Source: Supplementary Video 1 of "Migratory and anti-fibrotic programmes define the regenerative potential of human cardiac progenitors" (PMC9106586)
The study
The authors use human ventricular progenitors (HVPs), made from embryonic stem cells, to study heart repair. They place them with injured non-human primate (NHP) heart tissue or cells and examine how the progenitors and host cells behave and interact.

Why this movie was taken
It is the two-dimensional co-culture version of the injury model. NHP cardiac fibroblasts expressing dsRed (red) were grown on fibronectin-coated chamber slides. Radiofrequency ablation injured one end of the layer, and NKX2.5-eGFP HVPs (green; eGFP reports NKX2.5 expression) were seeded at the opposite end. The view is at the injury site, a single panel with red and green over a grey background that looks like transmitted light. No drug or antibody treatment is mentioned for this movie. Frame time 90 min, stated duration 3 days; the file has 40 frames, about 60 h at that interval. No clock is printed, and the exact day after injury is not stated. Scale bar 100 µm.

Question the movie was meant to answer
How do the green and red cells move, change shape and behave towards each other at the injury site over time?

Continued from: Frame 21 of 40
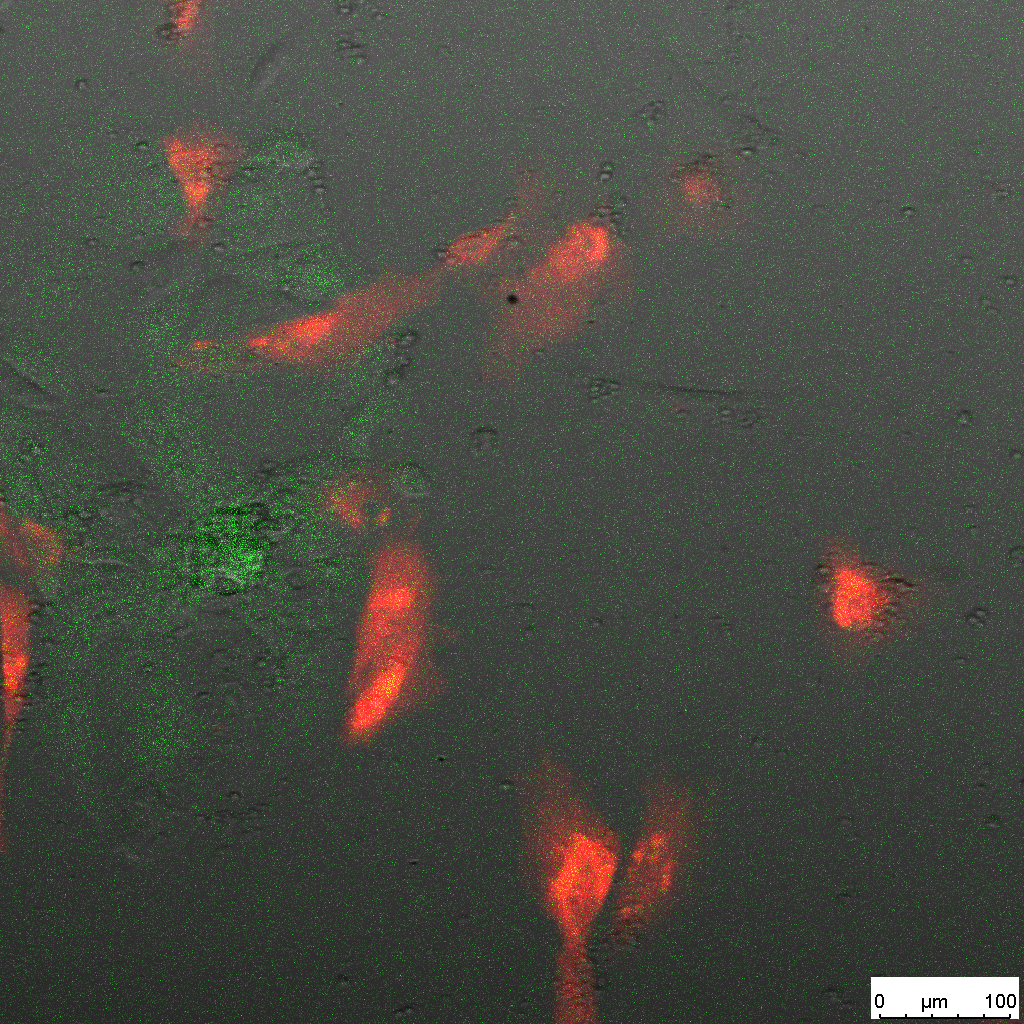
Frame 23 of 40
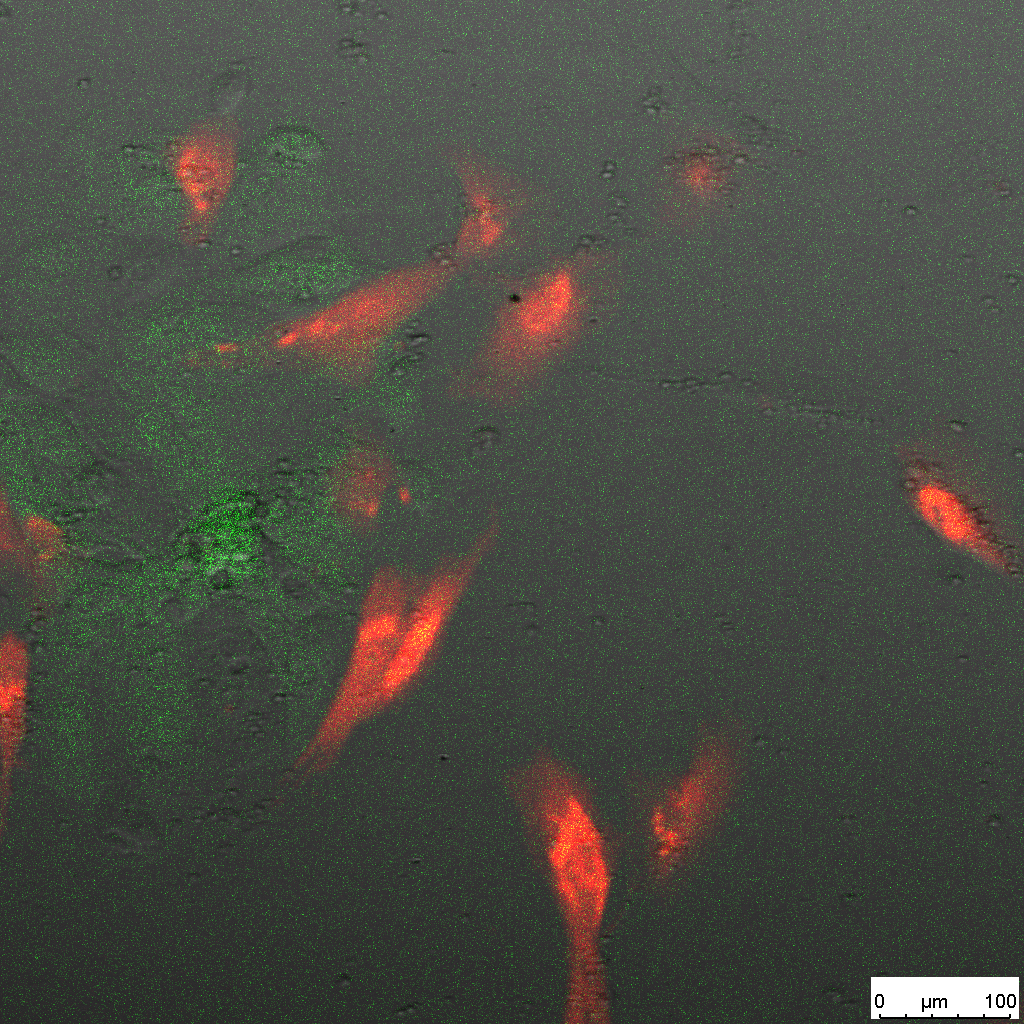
Fibroblast-fibroblast contact now seems to steer much of the movement. In the aligned pair, within 1.5 h the former leader sends a thin process back along the sheet and the follower extends one past it. The follower then slides about 50 µm alongside, at a steady pace, while the leader's body backs up by about 25 µm. Each has its protrusion at opposite ends, so the leader has probably reversed polarity rather than just stalled.

The long-resident fibroblast completes more of its exit: its body shifts about 25 µm outward and the tip of its thin rear, still among the HVPs, slides nearly 20 µm after it. Its front gains ground slowly where it meets another fibroblast, which pivots away, again consistent with contact response. The HVPs stay put, so active crawling remains the best explanation.

One fibroblast crawls about 40 µm toward the sheet behind its lamella, strengthening the case against long-range repulsion. Far from HVPs, a fibroblast separates from its stationary neighbour, and the free cell travels nearly 100 µm before elongating across its path, probably turning. Dispersal therefore does not require HVP contact.

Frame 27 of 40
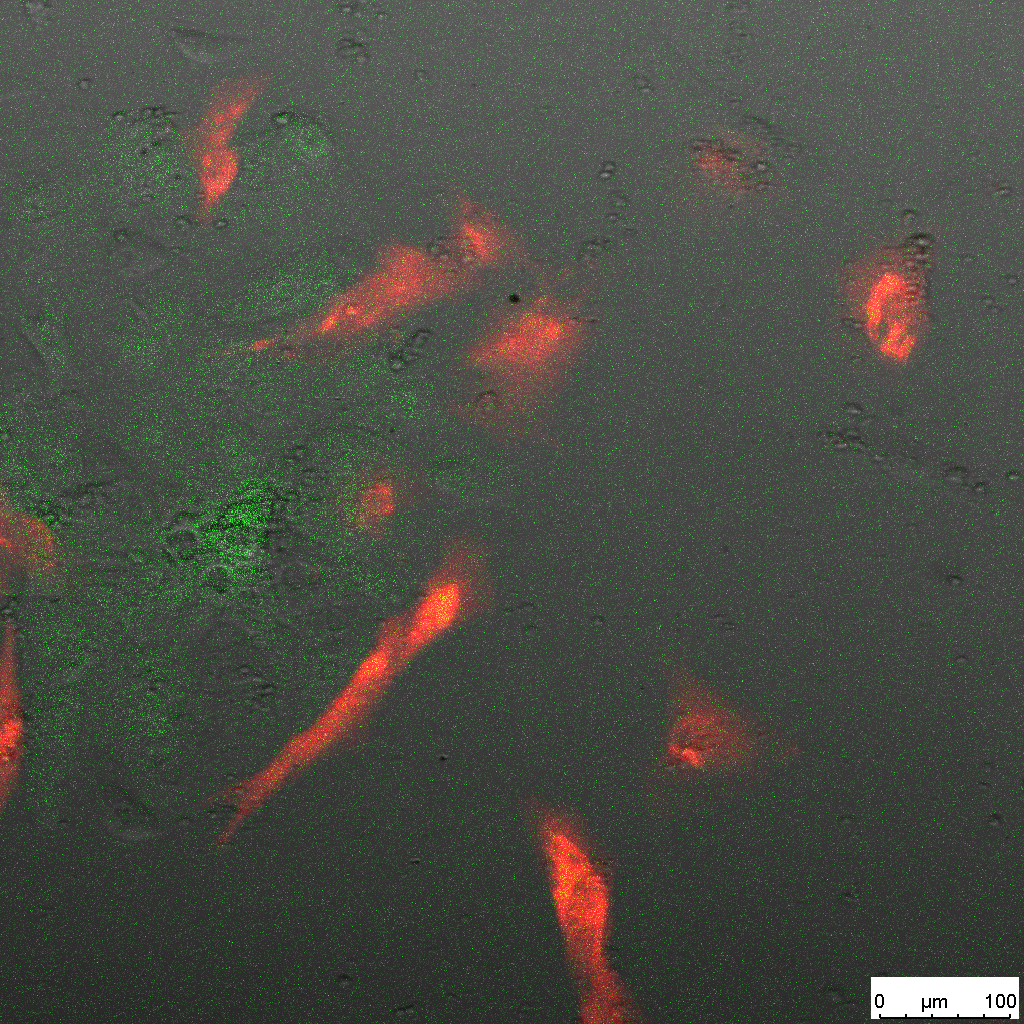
The paired fibroblasts complete a polarity reversal relative to each other and slide apart, from side by side to nearly end to end, while still touching. One extends its process about 80 µm along the HVP border. The other first lengthens its opposite process, then withdraws it and compacts by 4.5 h, before spreading a broad front. Opposed protrusion with a stable contact fits fibroblast-fibroblast repolarisation, though the border may still guide their axis.

The long-resident fibroblast moves its body another 30 µm outward, and its rear tip slides almost as far without letting go, so the rear drags among the HVPs rather than staying pinned. The upper-border fibroblast sends a narrow process outward without leaving. The HVP sheet spreads slowly, by about 7% in area, so pushing remains unlikely.

The free fibroblast confirms its turn: it retracts its far tip and crawls about 165 µm roughly parallel to the sheet. A thin, particle-laden cell with neither dsRed nor eGFP, which has itself been crawling across open ground, meets it after 1.5-3 h, and the two then part. Contact with this unlabelled cell could have redirected the free fibroblast, though its turn had begun before they met.

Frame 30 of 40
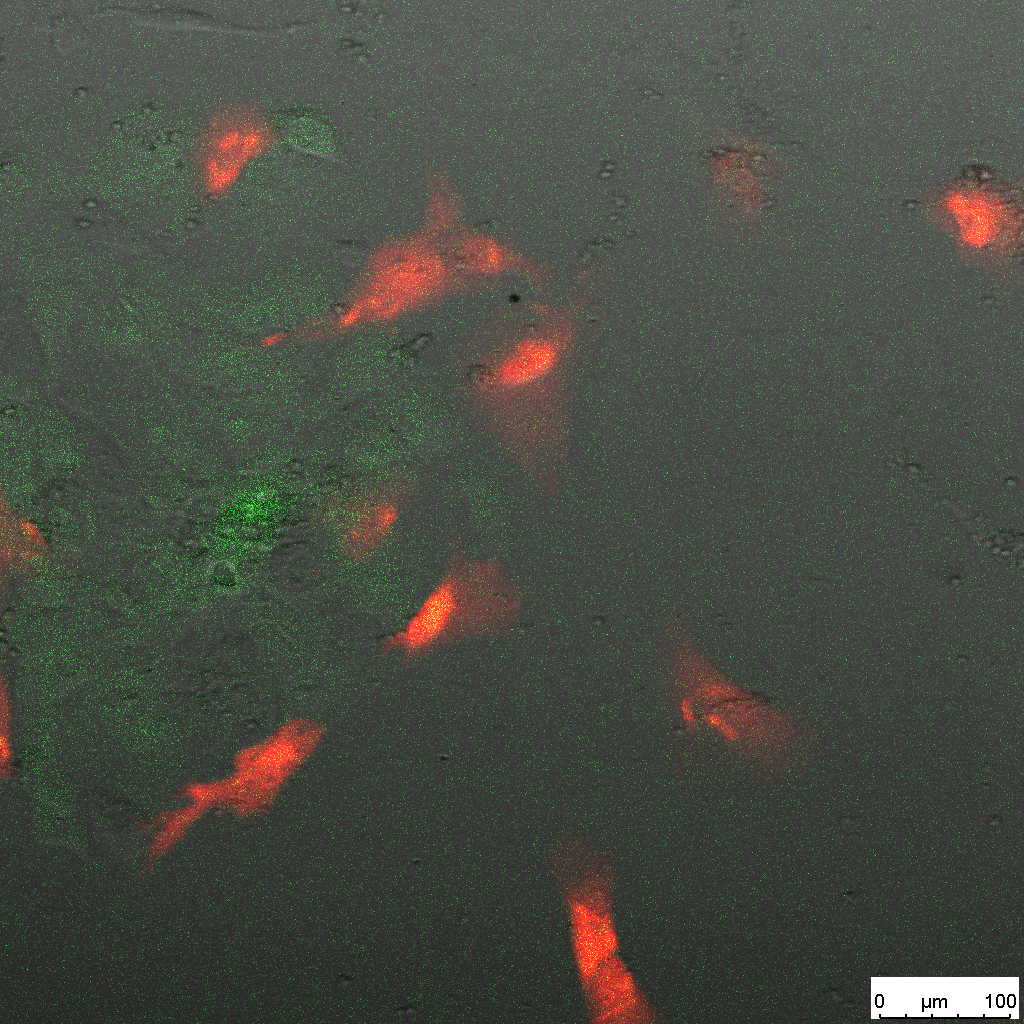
The paired fibroblasts now separate completely, following the opposed polarity they set up earlier. Their junction narrows, stretches into a thin tether by 3 h and is gone by 4.5 h, leaving a gap of roughly 75 µm. The lower cell does nearly all the travelling, about 100 µm along the HVP border behind a long forward process. The other holds its place and fans a lamella toward open ground. Opposing traction probably strained the shared contact until it or a retraction fibre let go, which fits fibroblast-fibroblast contact inhibition. The border may still guide the mover.

Exit from the sheet remains slow: the long-resident fibroblast gains only about 15-20 µm and keeps its thin rear among the HVPs, while at its front it raises a new protrusion away from the fibroblast it touches. The upper-border cell withdraws its outward process and compacts without leaving. The HVP sheet spreads by about 7%, far more slowly than the mover, so pushing still explains little.

The free fibroblast crawls another 85-100 µm, now farther from the HVPs, carrying a few particles on its surface. The unlabelled spindle it had met heads the other way, about 45 µm, so the two keep drawing apart, as expected if their contact repelled them.

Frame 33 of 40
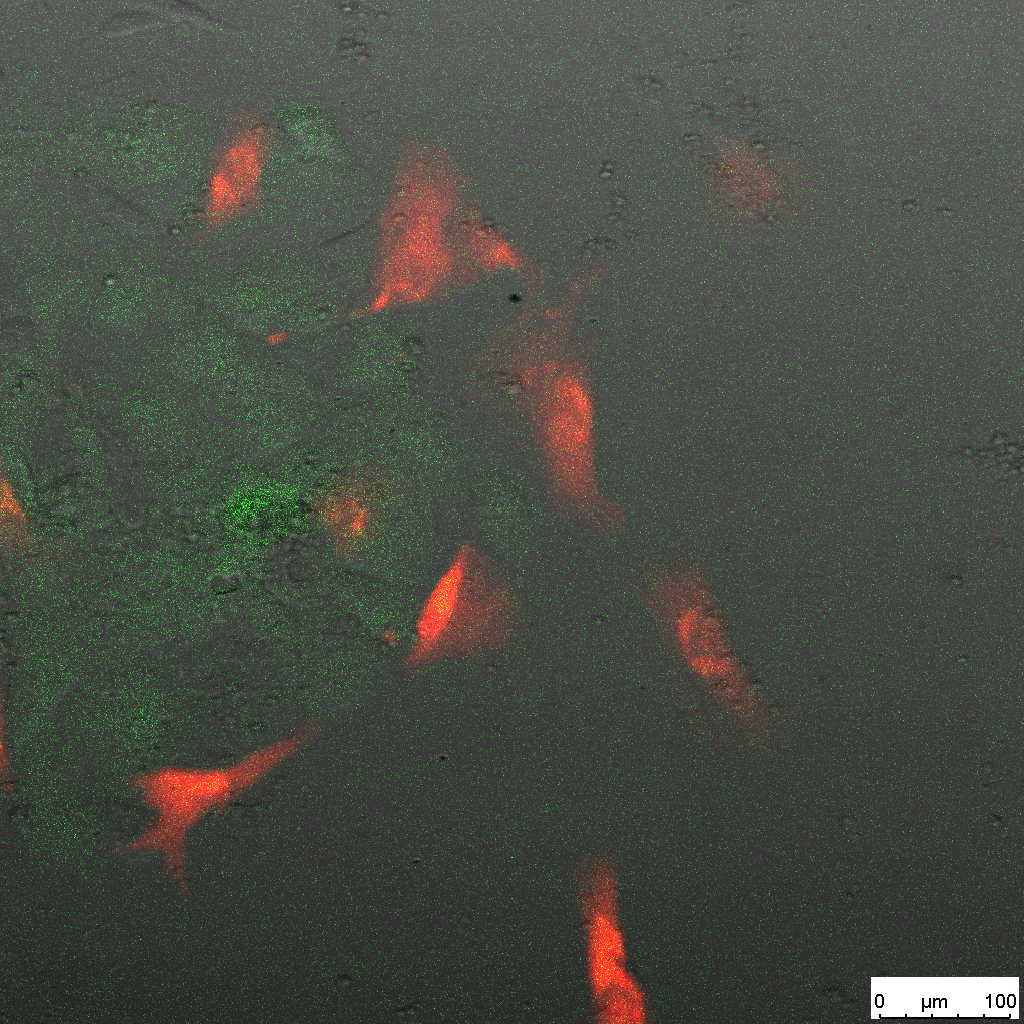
The long-resident fibroblast is now largely freeing itself from the HVP sheet, supporting slow rear release as the limit on its exit. Its rear tip stops sliding, and the tail behind the body stretches to a thread by 3 h and is gone by 4.5 h, leaving a dsRed-positive fragment at the stuck tip; it probably tore off there, though a thread too thin to see could remain. The body advances about 30 µm behind a broad lamella facing open ground. The upper former partner also leaves a small fragment at the border, but gains little ground despite its wide lamella, so spreading does not guarantee travel.

The lower former partner moves its body about 50 µm along the border while its rear stays anchored. Its front then forks, with one broad edge touching the sheet, so it keeps contact rather than fleeing. Beside the bright HVPs, a weakly labelled fibroblast compacts and shifts about 20 µm inward, with eGFP still overlying it, so exclusion remains incomplete.

Two fibroblasts outside the sheet narrow into spindles and converge, each moving about 50 µm, while the free one leaves view. The HVPs hold their place.

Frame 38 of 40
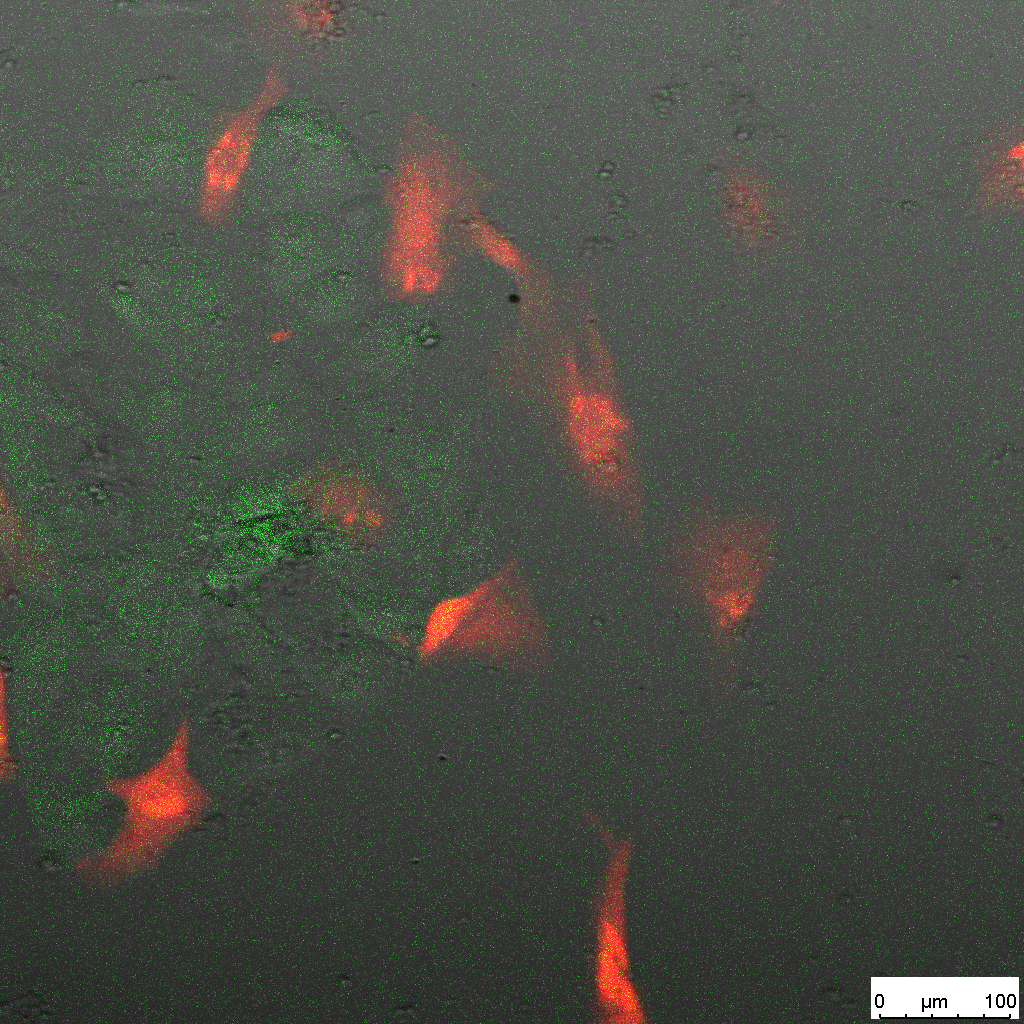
Releasing the rear does not commit fibroblasts to flight. The lower former partner merges its forked front into one broad edge and retracts its long rear process by 4.5 h. Instead of running on, it raises a new point along the HVP border, and its sheet-facing edge becomes notched. Contact probably stalled its front and forced repolarisation, much as in the earlier notched cell.

The long-resident fibroblast now has a blunt, withdrawn rear while its fragment stays put, supporting detachment, yet it gains little ground. The other former partner also keeps its lamella without travelling; its border fragment now looks like a strand reaching the body, so a tether may persist.

Farther out, one spindle retracts its lower end, broadens the opposite edge and moves about 50 µm toward its neighbour, veering slightly outward. A fibroblast enters from outside, and from about 3 h the upper-border cell draws out a process toward it, so fibroblasts can also extend toward one another. Around the bright HVPs, the eGFP-bright area widens from about 65 to 105 µm, probably through spreading, though focus could contribute. The sheet margin nearly holds. The weakly labelled fibroblast still lies within eGFP and the upper-border cell sits in a notch among HVPs, so separation remains partial.

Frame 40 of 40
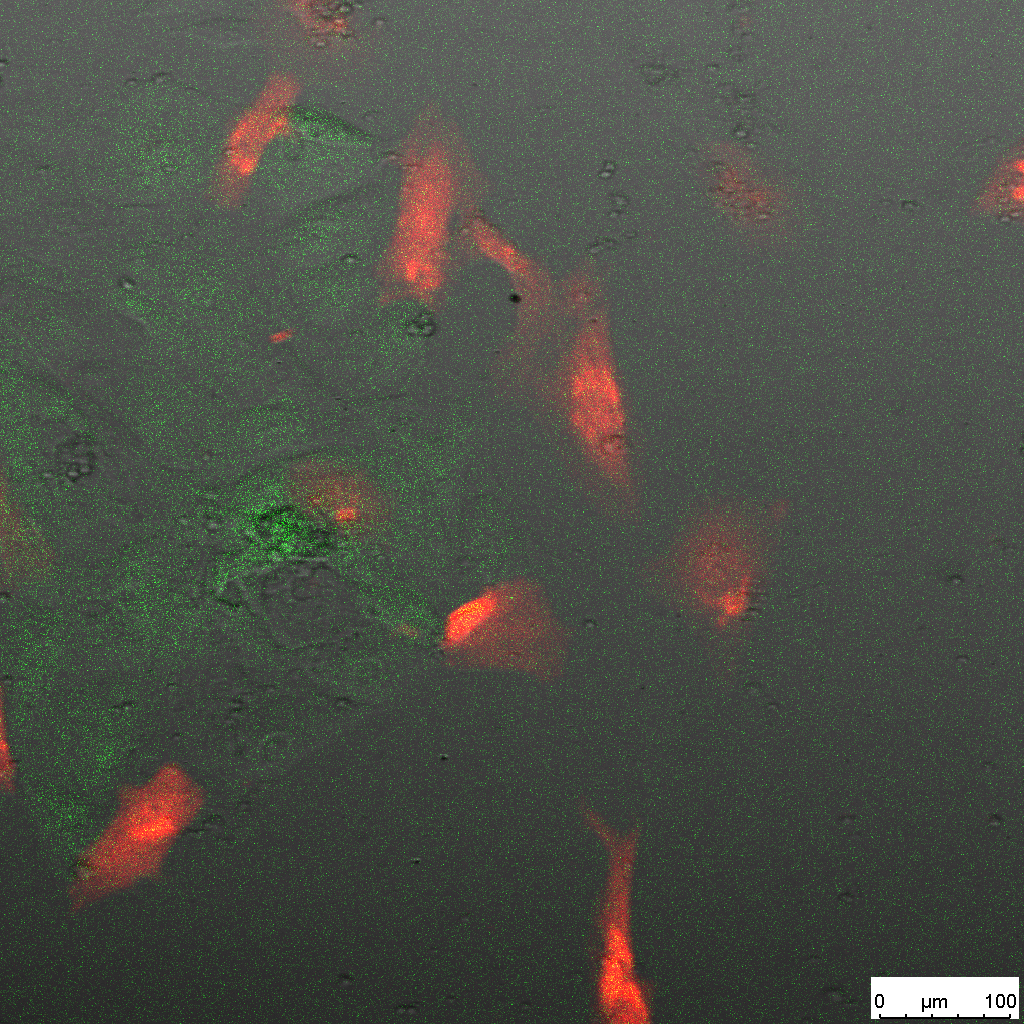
The fibroblast that stalled against the HVP border now resolves its stall by withdrawing, not invading. Its point along the sheet shortens within 1.5 h, then both sheet-facing points and the notch disappear. The opposite end broadens and the body shifts roughly 20 µm that way, consistent with protrusion collapsing at the contact and rebuilding elsewhere. It still skirts the border.

The other former partner moves about 15-20 µm outward, and its strand is again an isolated fragment, so the tether has probably broken or become too thin to see. The upper-border fibroblast broadens its outward end and advances nearly 30 µm, toward the newly arrived fibroblast.

The bright HVP area narrows again and shifts only about 10 µm toward the open side, making the earlier widening at least partly reversible. The weak fibroblast beside it moves slightly inward and still lies within eGFP, so repulsion is not uniform. Outside the sheet, a spindle merges its forked processes and closes on its neighbour.

At the end, HVPs hold a cohesive patch and fibroblasts mostly line its edge, which supports selective, contact-dependent redirection; no molecular cue is tested here.

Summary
This culture sets motile, dsRed-labelled cardiac fibroblasts against a cohesive NKX2.5-eGFP HVP sheet at an injury site. The free fibroblast averages 20-35 µm/h over several hours and reaches about 55 µm/h between frames. The HVPs stay together and spread much more slowly: across 58.5 h their margin advances roughly 80-150 µm, about 1.5-2.5 µm/h, and the visible eGFP area doubles from about 0.09 to 0.18 mm². Total eGFP rises far less, so most of this looks like spreading, with growth or entry from outside view possible.

Early on, HVPs close their internal gap and a fibroblast front stalls at their border (by 10.5 h). Fibroblasts then turn or detach there (15-18 h), some after touching each other, and HVPs spread into ground they leave. A touching pair reverses polarity and separates (33-43.5 h). The long-resident fibroblast, inside the sheet at the start, loses the eGFP signal over it (18-27 h), then works its way to the edge, freeing most of its rear by about 48 h.

By 58.5 h HVPs hold a larger patch with most nearby fibroblasts along its rim. Active fibroblast crawling explains the fast moves; slow HVP expansion may contribute to the overall sorting.

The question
Partly answered. Fibroblasts move singly or in pairs, cycling between spindle, fan and compact shapes, while HVPs advance slowly as a flat sheet. At contact, fibroblasts often stall, become notched, repolarise and leave or skirt the border (frames 8-13, 38-40). The long-resident cell's loss of overlap and outward passage (frames 13-19, 21, 30, 40) is the strongest evidence that the populations separate.

Repulsion is not uniform: at the end one weakly labelled fibroblast still lies within eGFP, another sits in a notch among HVPs, and others approach the sheet. Fibroblasts also redirect one another (frames 10, 18-30), and at least one motile cell carries neither label, so contacts can be missed and an HVP-specific response is not established. One field, 90 min sampling, and no fibroblast-only control or molecular readout leave rate and mechanism open.

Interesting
The long-resident fibroblast's rear tip slides about 60 µm behind the body between 28.5 and 42 h, then sticks; the tail thins and parts by 48 h, leaving a dsRed-positive fragment that stays to the end. Strong rear adhesion may limit exit, with membrane tearing off. I am fairly confident of the fragment, less of the cause. Image membrane and paxillin every few minutes, and alter myosin activity or fibronectin density.

eGFP over that fibroblast starts at about twice the level in nearby HVPs, matches it by 4.5 h, and is almost gone by 27 h while the HVPs around it keep theirs. HVPs probably draw off a fibroblast before it leaves. The weak fibroblast beside the brightest HVPs keeps its eGFP overlap, so HVPs may differ in repulsive signalling, or the two may lie at different depths. Confidence is moderate for the clearing, low for the cause. Use z-stacks, a constitutive HVP marker, and NKX2.5 and guidance-receptor staining.

Several fibroblasts travel along the HVP border rather than straight away. The margin may guide their polarity, through contact or deposited matrix, though fibroblast-fibroblast alignment could do the same. In other cells, strong repulsion between unlike types with weak repulsion within a type goes with segregation and a sharp border (PMC5550979); here fibroblasts seem to repel each other too. Confidence is moderate for the behaviour, low for the cue. Compare isolated fibroblasts at HVP, control-cell and inert edges, then perturb candidates such as Slit-Robo or Eph-ephrin.

